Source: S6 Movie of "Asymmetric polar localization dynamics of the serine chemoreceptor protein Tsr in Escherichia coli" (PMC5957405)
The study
The authors use single-molecule and bulk fluorescence imaging, with photobleaching, in living E. coli K-12 cells to ask how the membrane receptor Tsr comes to be located at the cell poles. By the authors' convention, the pole that is brighter in a time-summed image is called old and the other young.

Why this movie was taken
It is one of four movies used to track labelled Tsr and build a localization map. Strain BW36931 makes a Tsr-Venus fusion at a low level from a single chromosomal copy. The grey signal is Venus fluorescence, from single molecules or small clusters; there is no other marker. Cells are stuck to polyethyleneimine-coated glass and lit continuously by a 488 nm laser just outside total internal reflection, so Venus bleaches during filming. Single panel, small crop. A companion movie was taken at 30 frames per second; the rate, duration and scale of this one are not stated, and many frames in the file are duplicates.

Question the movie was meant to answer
Where in the cell is labelled Tsr seen over time, does it move, and how long does it stay in any one place?

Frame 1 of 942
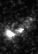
Tsr is the serine chemoreceptor of *E. coli*, an inner-membrane protein that works as homodimers grouped into trimers. Known from other work, these trimers join CheA and CheW in large arrays, mostly at the poles, where serine binding lowers CheA kinase activity and so, through CheY-P, changes how often the flagellar motors reverse. New receptors insert into the membrane and must somehow reach the pole: by diffusing until an array or the curved polar membrane captures them, by clustering along the sidewall first, or by being inserted near the pole. Following a few Tsr-Venus molecules made at low level tests where receptors dwell and whether they move between sites.

At the start, before much bleaching, labelled Tsr is already very uneven. The largest pool sits at what is probably one pole, bright enough to suggest many receptors held together, though display saturation prevents counting. A smaller, separate cluster lies farther along the probable cell axis, perhaps on the lateral membrane. Beyond it, a faint patchy haze with one weak spot probably marks the rest of the cell and its other end, holding few or fast-moving receptors plus autofluorescence. No outline is labelled, so these positions are inferred, and one frame cannot show whether either cluster is mobile.

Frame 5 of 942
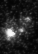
Over these first few exposures Tsr behaves as at least two kinds of population, one held in place and one less settled. The large polar pool keeps its position and stays saturated, as expected for receptors locked into a chemoreceptor array, although small losses or arrivals there would not show. The smaller cluster also stays put, to within about its own width, so it is not diffusing freely along the membrane on this timescale. It dims clearly between one distinct exposure and the next. Bleaching or blinking of a few Venus molecules, or receptors leaving, could explain this, and a persistent drop would argue against blinking.

Toward the far end, the weak spot brightens, fades and shifts by about one spot width. This is probably one or a few receptors moving within the membrane there, but separate molecules blinking nearby would look similar. No labelled receptor is seen travelling from the smaller cluster to the bright pole.

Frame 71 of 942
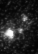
Tsr in the smaller cluster is staying at one site while its signal fluctuates. It recovers from the earlier dimming, stays bright for a while, then weakens, recovers and weakens again, always within about its own width. This corrects the emphasis in my last note: that drop did not persist, so bleaching or permanent departure of receptors cannot explain it alone. Venus blinking and photon noise from a few molecules are the simplest explanation, though small movements in depth or receptor exchange are possible. The fixed position suggests tethering, perhaps in a small receptor assembly, but does not identify the anchor.

At the far end, Tsr signal is compact at first, spreads into a faint patch, then is compact again about one spot width from where it was. One or a few receptors probably move within that confined region, although different molecules lighting up would look alike. The large polar pool stays put and saturated, with no visible transfer to or from it.

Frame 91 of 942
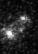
Receptors in the large polar pool stay held at one place and go on giving nearly the same light; only the last exposure shows a smaller saturated core. A loss confined to one exposure is within the photon noise and Venus blinking expected here, so neither bleaching nor departure of receptors is shown.

Tsr at the far end is the part that changes: it stays within about one spot width and, although it fades midway, it is on average brighter than before and compact in several exposures. Confined receptors slowing or gathering, or Venus molecules recovering from a dark state, could each do this; no receptor is seen arriving. The smaller cluster gives about a fifth less light than in the previous interval without moving, as expected if a few tethered receptors are losing fluorescent Venus, and nothing visibly crosses between the two.

Faint haze now suggests a cell body running from the bright pole past the far spot. If so, the smaller cluster lies along one flank, and the far spot on the opposite flank, near the far pole rather than at its tip.

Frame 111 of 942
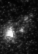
All three groups of Tsr receptors are staying where they were, with little net change in their light, so this interval mainly shows how long each site stays occupied. The polar pool regains its full saturated core at the next distinct exposure and keeps it, with only its edges fluctuating, as expected for receptors held in an array.

The far-end Tsr swings between a compact bright spot and a weak patch, and ends weak with another faint patch nearer the tip. Taken over the whole interval, however, it keeps the same site and nearly the same average brightness. Its spread and apparent shift in single exposures are therefore more likely photon noise or blinking in a few held receptors than a move along the membrane.

The flank cluster flickers but keeps its site, supporting tethering there. No receptor is seen passing between sites.

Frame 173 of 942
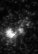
Tsr at the far end loses its compact form for the first time in a lasting way, while the other two pools remain held in place. It stays a bright spot through the early exposures, then within a few exposures gives way to a broad, patchy glow filling that end of the cell, which lasts for the rest of the interval. The peak falls by more than half, yet the total light from that end falls much less. Bleaching alone would have removed the light without spreading it, so some receptors have probably come free of the site and now move within the far end, blurred inside each exposure, while some Venus bleaches or goes dark. No single receptor can be followed through the change.

The flank cluster brightens, weakens for several exposures and partly recovers, always at the same site, so its long dwell still favours tethering. The polar pool stays saturated and fixed, as expected for receptors in an array. Its final bulge toward the flank cluster appears in only one exposure, alongside its usual edge flicker, and is not evidence of receptor transfer.

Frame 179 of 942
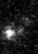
Receptors in the polar pool remain held at the same place, and the bulge toward the flank cluster is gone by the next distinct exposure, supporting the view that it was edge flicker rather than receptors leaving. The saturated core is somewhat smaller in all the later exposures and its outline changes each time. Bleaching of Venus in a fixed array could contribute, but an earlier shrinkage of this kind reversed, so a lasting loss is not yet shown.

Tsr in the flank cluster dims at once and stays weak, appearing broken up and then as a short streak at its usual site. With so few photons, this probably reflects blinking or bleaching of a few tethered molecules; the streak alone is not evidence of movement along the membrane.

At the far end, faint patches keep appearing around the old site without a compact bright spot. A few receptors may still fluoresce there, but autofluorescence and noise could look similar.

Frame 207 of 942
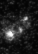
Tsr at the far end now recurs at two places instead of one: near its old site, and at a second site on the flank-cluster side of the same cell end, about one and a half spot widths away. Both are weak for several exposures, then a compact spot shows at the second site, and in the next exposure a bright one shows at the old site. This weakens the idea that the Venus molecules there had simply bleached. Mobile receptors captured or slowed at either side of the far end would look like this, as would dark molecules recovering; no track into either site is seen.

The polar pool gives about a sixth less light than just before, while flank Tsr and the far end are also dimmer. Because the sites dim together, a slight change of focus or illumination may add to Venus bleaching, and loss of receptors from the array is not needed to explain it. Flank Tsr stays weak, then ends compact and bright at its usual site, favouring blinking of tethered molecules over departure. The pool's brief extensions toward the flank side do not persist, so they do not show receptor transfer.

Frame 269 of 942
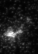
Tsr at the far end keeps recurring at the two sites on either side of that cell pole, often lit together, so separate held receptors or small clusters fit better than one receptor hopping. Only in the last few exposures does this pattern blur, with weak signal drawing toward the middle of the cell end.

Flank Tsr also keeps its site: it flashes brightly once early on, then appears in single exposures as a weak spot, a thin streak along the flank or short streaks reaching toward the pole, yet its average position does not move. Its light is fainter and slightly more spread than at first, which fits fewer tethered Venus molecules emitting, perhaps with some local movement.

In the final exposure a continuous bridge joins flank and polar signal for the first time. One or a few receptors may be diffusing between the sites, blurred within the exposure; overlapping edge flicker could look the same, and neither direction nor transfer is shown. The polar pool stays anchored and is on average slightly brighter than in the last interval, so its narrow, irregular core in this one exposure does not by itself show more bleaching.

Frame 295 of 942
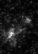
Labelled Tsr at the far end gathers into one compact spot, its sharpest for many exposures, lying midway between the two sites it used before. The change takes only a few exposures and the spot then holds its place within a fraction of its own width. Receptors from one or both sides may have slid a short way around the membrane of the far pole and been captured together. Different Venus molecules lighting up there could mimic this, because no continuous track joins the old sites to the new one.

The stretch of sidewall between the flank cluster and the polar pool stays brighter than before for about the first ten exposures, with links seen in several of them, then darkens again while the flank spot remains. This gives some support to receptors diffusing along that sidewall, though scattered light and blinking neighbours remain possible and no receptor is seen entering the pool.

The polar pool keeps its place and loses about a tenth of its average light, as slow Venus bleaching in a retained array would give. Its collapse to a narrow streak in the last exposure is a single reading and not a loss of receptors.

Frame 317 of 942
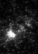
Tsr at the far end makes its clearest move so far. Its compact spot stays bright at the middle of the cell end for a few exposures, then lengthens, dims and shifts steadily over successive exposures by about one spot width toward the flank-cluster side, where it ends. The polar pool and the flank spot do not shift with it, so the cell is not drifting. One receptor or a small cluster slowly sliding in the membrane around the far pole fits best. Neighbouring Venus molecules lighting up in order could mimic it, but would have to do so in sequence.

Receptors in the polar pool are still there and largely fluorescent. Their average light is no different from the last interval, so the narrow streak just before it was noise or blinking in one exposure, and the bright finish need not mean gain either. The pool and far end do not fluctuate in step, so a tilting cell or a focus change is a poor explanation for the far-end change.

Flank signal remains weak near its usual site, and the sidewall between it and the pole is dark again, so nothing suggests transfer to the pole here.

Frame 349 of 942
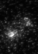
Tsr near the far end returns to two neighbouring sites. Its single spot fades, then two spots appear a little over one spot width apart, roughly side by side across that end of the cell. They blur, one dominates briefly, and both return at nearly the same places in the last two exposures. Simultaneous signal argues against one receptor hopping between them throughout, so the slide seen in the last interval need not be how both sites come to be filled; separate receptors or small clusters, blinking independently, fit the pair.

The polar pool stays anchored and fluctuates strongly from one exposure to the next, including some deep dips, but its average light is almost the same as before. Photon noise and blinking explain the dips, with at most slow bleaching underneath; the other sites do not dim in step, so uniform defocus is unlikely.

Flank Tsr is at its weakest so far: it appears as short streaks, brightens once, then spreads and nearly vanishes, through blinking, bleaching or local diffusion. No receptor is seen travelling between sites.

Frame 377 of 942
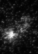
Receptors in the polar pool remain held together and still fluorescent: the signal dips and broadens, then shows a bright, compact core through the final exposures at the same site. Its average light has hardly changed, so these swings are mostly blinking and photon noise over slow bleaching at most.

Tsr near the far end keeps its two-site pattern. Both sites fade, brighten together, then weaken into specks and finally diffuse patches, displaced by no more than about a spot width. Their repeated appearance supports separate confined receptors or small clusters over a single hopping receptor.

Flank Tsr returns as scattered patches and, in several of the later exposures, as a broken chain along the sidewall from the bright pole toward the far end. Because the chain recurs on the same flank, random noise is an incomplete explanation. Several receptors lying along that membrane, diffusing or blinking, could produce it. The chain has no trackable direction, so delivery to the pole is not shown.

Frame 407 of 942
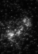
Several Tsr receptors now seem to lie along the flank between the bright pole and the far end, and the stretch beside the pool is the brightest it has been since the first exposures. Signal recurs in most exposures at two neighbouring flank positions, one beside the polar pool and one about two spot widths farther away, and both end compact. Because these sites repeat within about a spot width, random noise is a weak explanation. Separate blinking receptors or small clusters on the sidewall membrane fit best. A single receptor stepping toward the pole does not, since both sites are lit together and their brightness shows no steady progression in either direction.

The nearer flank patch often merges with the edge of the polar pool, then separates again, so capture is not shown, although receptors exchanging over that short distance could not be told apart from overlap. The pool stays anchored and as bright as before; the shrunken core in the last exposure is one reading and could be blinking or photon noise.

Far-end Tsr keeps its two-site pattern, with the sites somewhat closer at the end.

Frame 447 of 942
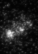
Tsr on the flank appears less strictly fixed than two permanent sites would suggest. The two patches give way to one, which breaks into weak specks and then regathers as a short streak close to the polar pool. Over the following exposures the brightest flank signal lies progressively farther from the pool, ending compact near the farther of the two earlier sites. One receptor or small cluster diffusing slowly in the sidewall membrane could do this, so my last note dismissed movement too firmly. Different Venus molecules lighting up at neighbouring positions remain possible. If it is movement, the later part runs away from the bright pole, so it is not capture there.

The polar pool stays anchored and gives about a tenth less light on average than in the last interval, as slow Venus bleaching in a retained array would; its broad, bright finish is a single exposure. Far-end Tsr merges, spreads and separates again, finishing weaker and about one spot width nearer the tip. The pool does not shift that way, arguing against whole-cell drift.

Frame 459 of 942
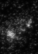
Labelled Tsr on the flank fades as it spreads. The compact patch dims at the next exposure, nearly disappears, then returns only as a weak streak and short arcs. What remains lies slightly farther from the bright pole than the patch did, so the outward shift of the last interval is not contradicted, but the signal is now too weak to follow as one unit. Blinking or bleaching of a few loosely confined receptors fits as well as slow travel along the sidewall, and faster diffusion could also blur the signal.

Tsr at the far end merges, weakens to a faint patch, then regathers into a compact bright spot with a dimmer patch toward the tip. Most of this signal lies on the flank-cluster side of that pole, while the other side is nearly dark. This pair does not sit exactly where the last two spots did, so the sites there may be regions of hindered movement or neighbouring blinking molecules more than fixed points.

The polar pool stays anchored, a little duller on average than before. Receptors probably remain in the array with fewer Venus molecules emitting.

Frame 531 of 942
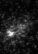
Receptors in the polar pool remain anchored while their combined light goes on falling slowly, about a tenth lower on average than in the last interval. Around this trend single exposures swing widely, from a faint, spread patch to the bright core of the final exposure. Blinking and photon noise can make the swings, and Venus bleaching in a retained array the trend. A compact spot beside the pool lasts only one exposure, too briefly to show a receptor leaving or joining.

On the flank, Tsr regathers from a diffuse streak into brighter patches near its usual site, becoming compact before dispersing. Its return within about a spot width supports a favoured membrane site with loose confinement more than steady travel.

Far-end Tsr holds on the flank-cluster side of that pole through most of the interval, then loses its compact form and finishes as weak specks, while haze spreads through the middle of the cell. Bleaching, dark Venus or faster-diffusing receptors could each do this, and no transfer to the bright pole is seen.

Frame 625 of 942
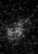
Tsr on the flank brightens and shows its steadiest confinement for some time. The signal regathers into a compact patch, changes shape from streak to patch over the next exposures, keeps its brightest part within about a spot width, and averages about a quarter more light than in the last interval. Bleaching can only remove light, so receptors must have collected at this sidewall site or dark Venus there must have recovered. That long dwell favours a small assembly over the slow outward travel I once proposed.

Late in the interval, Tsr also appears on the opposite flank, roughly level with the first cluster and about halfway along the cell, as a compact spot recurring over some ten exposures. A few receptors there were probably captured or slowed, or came out of a dark state.

The polar pool stays in place and holds its average light, though single exposures swing from a bright core to dim patches. In the final exposure both main sites lose their compact form; one exposure with few photons cannot show receptors dispersing or crossing.

Far-end Tsr remains weak and patchy, with no lasting compact spot, so few of its receptors are detectable now.

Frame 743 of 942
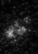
Receptors in the polar and flank pools remain held at their sites, with fewer Venus molecules probably emitting from the pole. Both pools regather at the next distinct exposure, so their joint loss of form was one noisy exposure and not receptors dispersing. The pole gives about a seventh less light on average than in the last interval and never regains its broad saturated core, which fits bleaching within a retained array.

Flank Tsr is briefly as bright as the pole or brighter, while its centre lies about half a spot width nearer the pole than before. It then becomes an arc, fades into haze touching the pool, and ends as a broad patch with a second peak about one spot width farther from the pole. Separate loosely confined receptors blinking, or a short local movement, could explain this; no transfer is seen.

Tsr on the opposite flank fades at first, then returns in the later exposures as a weak spot that repeats near one place, level with the flank cluster. Its recurrence suggests receptors held in the sidewall there. Far-end signal spreads, nearly vanishes, then returns as a small pair of specks, suggesting that a few receptors there still fluoresce.

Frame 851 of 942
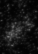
Labelled Tsr builds up on the opposite flank while the polar pool keeps fading. A spot there recurs through most of the interval within about half a spot width, and becomes as bright as the original flank cluster, about halfway along the cell and facing it. Light that rises at one site while the pool bleaches must come from receptors arriving and being held, or from dark or newly fluorescent Venus; the steady position suggests a tether. In other work, receptor clusters are reported at future division sites (PMC2691949), and lateral clusters keep their place in the cell wall (PMC6202326). Whether either applies here is a guess.

The polar pool remains anchored and is still the brightest site on average, although it gives about a sixth less light and swings from compact to spread. Advancing Venus bleaching in a retained array fits best. Its break-up in the last exposure is a single reading.

At the far end, Tsr is compact on the opposite-flank side of that pole for many exposures, then weakens, and signal returns on the other side. Receptors were probably captured or slowed there until they bleached, blinked or moved. Flank Tsr recurs as a loose patch and fades to haze by the end.

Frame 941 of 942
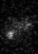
Receptors in the polar pool are still held at the site they occupied at the start. Their light has almost stopped falling: it averages only slightly less than in the last interval, and the pool stays the brightest site on average, ending as two adjoining peaks without a saturated core. The brighter last exposures are too few to show recovery. At about a third of its starting light, the pool fits slow Venus bleaching in a retained array.

Tsr on the opposite flank keeps its place for many exposures, then blurs into haze toward the end, so those receptors bleached, blinked or came free. Far-end Tsr recurs as a compact spot on the flank-cluster side of that pole, then ends as a weaker elongated patch in the same region, so a few receptors there probably remain loosely confined. Flank Tsr returns briefly as a patch and then specks before fading into haze, which fits bleaching or faster diffusion.

Across the movie, Tsr repeatedly reappears at favoured sites, with short shifts of about a spot width between neighbouring places, and no delivery to the pole is seen. Blinking and the unknown frame rate prevent true dwell times from being measured here.

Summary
Tsr is an inner-membrane serine receptor. Known from other work, its dimers form trimers that join CheA and CheW in signalling arrays, mostly at the poles. Here labelled Tsr occupied a large pool at one probable pole, a flank cluster about halfway along the cell, the two sides of the far pole and, late on, a second sidewall site opposite the flank cluster. The polar pool kept its place from frame 1 to 941 and faded slowly to about a third of its starting light, an underestimate of the loss because it was saturated at first. Venus bleaching in a retained array fits; its many deep dips (for example 91, 295, 625) lasted one exposure and did not recur in step at the other sites. Flank Tsr held one site through 173, dimmed, brightened again at about 541–660, then faded to haze. Far-end Tsr was compact until about 127, spread out, then recurred at one or two places. Opposite-flank Tsr appeared at about 603–623 and was strongest at about 741–900. No receptor was seen travelling to the bright pole.

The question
The movie answers this partly. Where: mainly at one pole, with smaller amounts on both sidewalls near mid-cell and on either side of the far pole. Movement: the polar pool stays put. The clearest shifts are at the far end, where two spots gave way to one midway between them (about 257–271), which then moved about one spot width toward the flank-cluster side (299–317), and on the flank (433–457, outward by about one spot width). Slow sliding of captured receptors fits, but neighbouring molecules blinking could mimic it. The spreading at about 130 suggests receptors coming free. Bridges between flank and pole (about 265–287, 379–405) do not show transfer. Duration: the polar site is occupied throughout, the flank site for most of the movie, and the first far-end spot for about 30 distinct exposures (61–127), but these measure the site, not one receptor's stay. Unknown frame rate and blinking prevent dwell times. How Tsr reaches the pole is not answered.

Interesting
1. Two sidewall sites face each other about halfway between the poles, and both brightened while the pole bleached or held level (flank 541–660, opposite flank 741–900). Local capture of receptors is likely, with recovery of dark or newly fluorescent Venus as the alternative; confidence is moderate for the sites, low for the cause. In other work about a third of labelled Tar sits in smaller lateral clusters, and clusters are reported at future division sites (PMC2691949). Imaging Tsr with labelled CheA and FtsZ and a membrane outline, and repeating without CheA and CheW, would test array assembly and division-site placement.

2. Far-end Tsr sits at the two sides of the pole short of its tip, often both at once (181–260, 321–400), with a single central spot between (about 271–303). Receptors sliding around the polar membrane between weak capture sites could explain this; confidence is moderate. Faster, brighter tracking with a membrane stain would help.

3. The polar pool fades without shifting. Fresh receptors replacing bleached ones need not be invoked, and FRAP on Tar found little receptor exchange in clusters (PMC3203854). Bleaching only the pole in live cells and following recovery, with fixed cells as a control, would measure exchange here.

